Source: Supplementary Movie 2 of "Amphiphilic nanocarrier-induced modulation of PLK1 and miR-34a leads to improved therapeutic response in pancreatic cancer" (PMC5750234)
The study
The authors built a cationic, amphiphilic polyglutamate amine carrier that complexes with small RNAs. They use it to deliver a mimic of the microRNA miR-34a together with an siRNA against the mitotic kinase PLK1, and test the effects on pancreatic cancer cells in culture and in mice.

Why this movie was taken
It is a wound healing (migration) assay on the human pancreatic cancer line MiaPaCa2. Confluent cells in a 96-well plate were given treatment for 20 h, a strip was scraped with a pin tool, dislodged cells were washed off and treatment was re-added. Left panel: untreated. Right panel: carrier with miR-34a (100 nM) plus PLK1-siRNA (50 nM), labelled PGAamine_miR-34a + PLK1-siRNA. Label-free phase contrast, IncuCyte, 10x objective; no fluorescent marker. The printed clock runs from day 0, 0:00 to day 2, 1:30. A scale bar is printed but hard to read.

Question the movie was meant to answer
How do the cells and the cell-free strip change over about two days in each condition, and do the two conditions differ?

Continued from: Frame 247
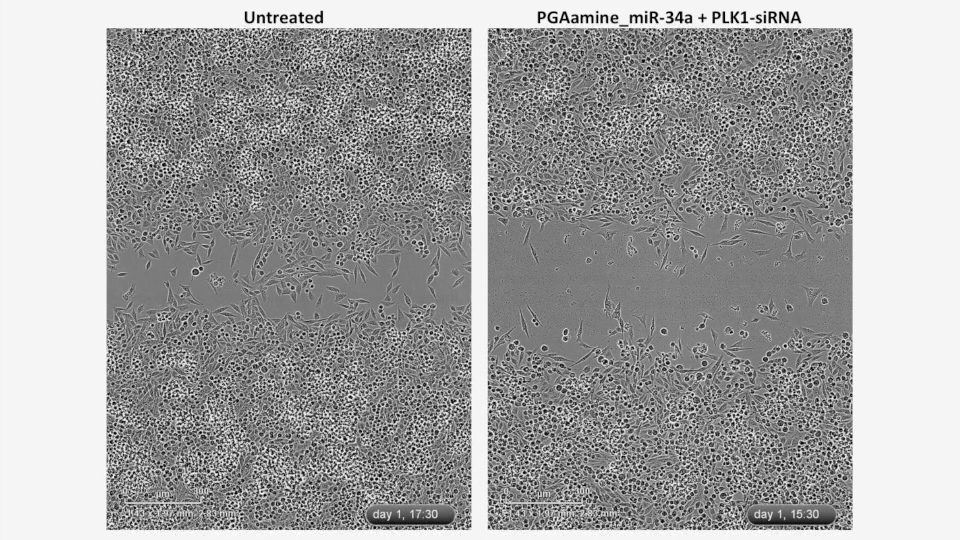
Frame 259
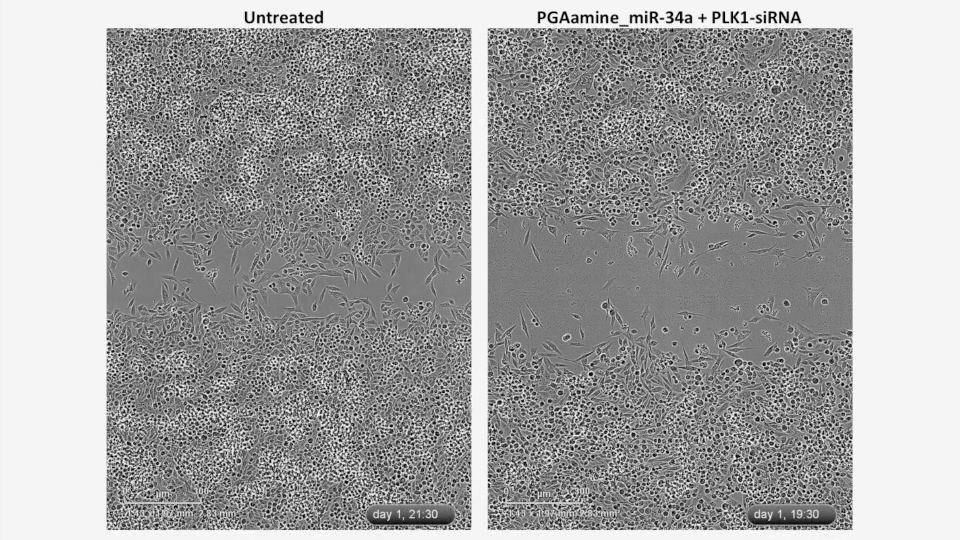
Untreated cells are turning the links into a broader populated bridge. By 21:30 spindle cells from the upper border merge loosely with the island across a wider front, and cells beneath the island reach the lower border, leaving bare ground mainly as pockets on either side. The island's parallel cells lose some alignment as they mix with arrivals, as expected if individual crawling, rather than a cohesive sheet, closes the gap. The large round cell near the granular cluster persists at 19:30, but by 21:30 several smaller round cells occupy that area. Delayed division fits, though departure and arrival between two-hour scans could look the same.

Treated cells still reshape more than they invade. A process-bearing scout ahead of the lower margin gives way to a round cell with a thin trailing shape by 19:30, suggesting retraction or mitotic rounding, while nearby spindles persist and both fronts shift little. The spindle that came from the old round pair is now very thin and long, with two small round bodies resting against it. The two daughter spindles near the upper margin keep their place, elongated but almost stationary, so polarity does not ensure migration. At a matched 19:30, the treated strip is still far wider and emptier.

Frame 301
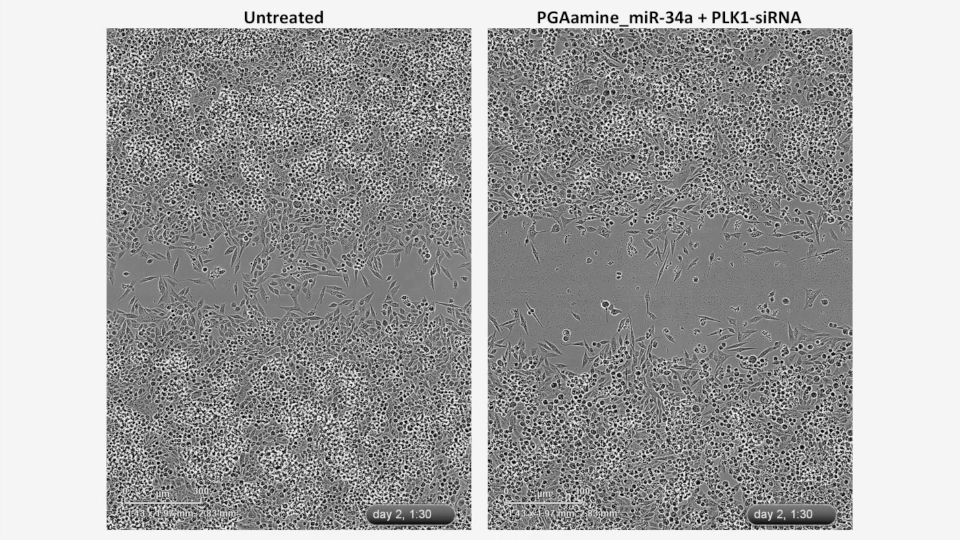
Untreated cells finish by thickening a populated bridge rather than sealing the wound. By 1:30 spindle cells, some in short rows, link both borders through the old island, but bare pockets remain on either side, where scattered cells still crawl singly. Progress over these last four hours is modest, as expected when weakly cohesive cells infiltrate instead of pulling a sheet shut. Behind both borders the sheet has heaped into bright patches of small round cells, more than in the treated sheet, so crowding continues even where the gap is not filled.

Treated cells stay polarised while colonising little. Below the upper margin a loose group lengthens into roughly parallel spindles, yet the dense fronts hardly shift. The round scout with a trailing shape is joined by a second rounded cell at 23:30, which partly respreads by 1:30, so loss of grip can be reversible here. A broad, fan-shaped cell persists in the upper sheet, compatible with failed division, though nuclei cannot be counted.

At a matched 1:30, the treated strip has closed to about half its first width and holds nearly three times as much bare ground as the untreated one. Treatment slowed closure, but without carrier-only or single-RNA controls here, I cannot separate carrier, miR-34a and PLK1 effects, or migration from proliferation. Both clocks then stop, so the final stillness is not cell arrest.

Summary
MiaPaCa2 cells invade a cleared strip mainly as loosely attached individuals, through protrusion, adhesion and detachment, and probably divide inside it too: stranded or scout cells round up, turn lobed and blebbing, and lie as pairs. Untreated edge cells elongated by 3:45 and sent scouts ahead of ragged borders by 8:15. A stranded clump loosened into crawling spindles between 8:15 and 15:00 and seeded an island. Cells reached close to it from both sides by 23:15, joined it to the upper front by day 1, 3:30, and formed a broader bridge by day 1, 21:30. Links repeatedly broke and reformed, and bare pockets remained at day 2, 1:30.

Treated cells began less crowded and more elongated. Their margins advanced throughout the first day, more slowly than untreated ones overall but at least as fast between 8:15 and 12:45, then nearly stalled after about day 1, 11:30. Many processes shortened again and several scouts rounded, one for at least ten hours. Some treated cells nevertheless divided and respread. Most stranded fragments stayed inert. Both miR-34a and PLK1 loss could reduce cell supply and miR-34a could weaken motility, but the movie does not show either target.

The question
The conditions differ clearly in these two fields. The strips start at about 680 (untreated) and 715 µm (treated). At matched times they measure about 410 and 515 µm at 15:00, and 290 and 460 µm at 24 h. At day 2, 1:30 untreated cells bridge the gap, leaving about 10% of the original strip bare, against nearly 30% in the treated field, whose fronts have closed about half the distance. Neither closes fully. The panels show the same scan times slightly out of step, so clock offsets do not explain the difference. The cause is answered only partly: one field per condition, different starting density and shape, and no carrier-only or single-RNA controls leave migration, proliferation, adhesion and survival unseparated.

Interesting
1. Treated sheets contain conspicuously large round cells, clearest from 20:15 to day 1, 1:30, and some broad, flat ones. One treated scout rounds at 23:15 and is still single and round at day 1, 9:30, yet another cell rounds at 21:45, is a pair at 22:30 and gives two spindles. In other tumour lines PLK1 inhibition gives mitotic arrest, slippage or failed cytokinesis [PMC4218841], so patchy knockdown would fit; low density or lost adhesion could also explain parts of this. An untreated island cell also stays round for hours. Confidence in size is moderate, in cause low. Test with phospho-histone H3, DNA content and nuclear-reporter imaging, including single-RNA controls.

2. Treated cells can be strikingly elongated yet almost stationary: two sister spindles near the upper margin hold their place from day 1, 3:30 to the end. Protrusion may be uncoupled from traction or rear release. Confidence is high in the shapes, low in mechanism. Test with single-cell tracking, traction-force microscopy and paxillin imaging, with proliferation blocked.

3. The untreated clump seeds an island whose cells alternate between round and spread shapes, so closure depends partly on survivors within the strip. Round pairs can stay unspread for hours in both conditions, and one treated pair took nearly a day before a member spread, so roundness alone does not mean death. Confidence is high for seeding, moderate for reversible rounding. Test by tracking labelled cells and comparing clump-free wounds; a viability dye would show whether treated fragments are dead.

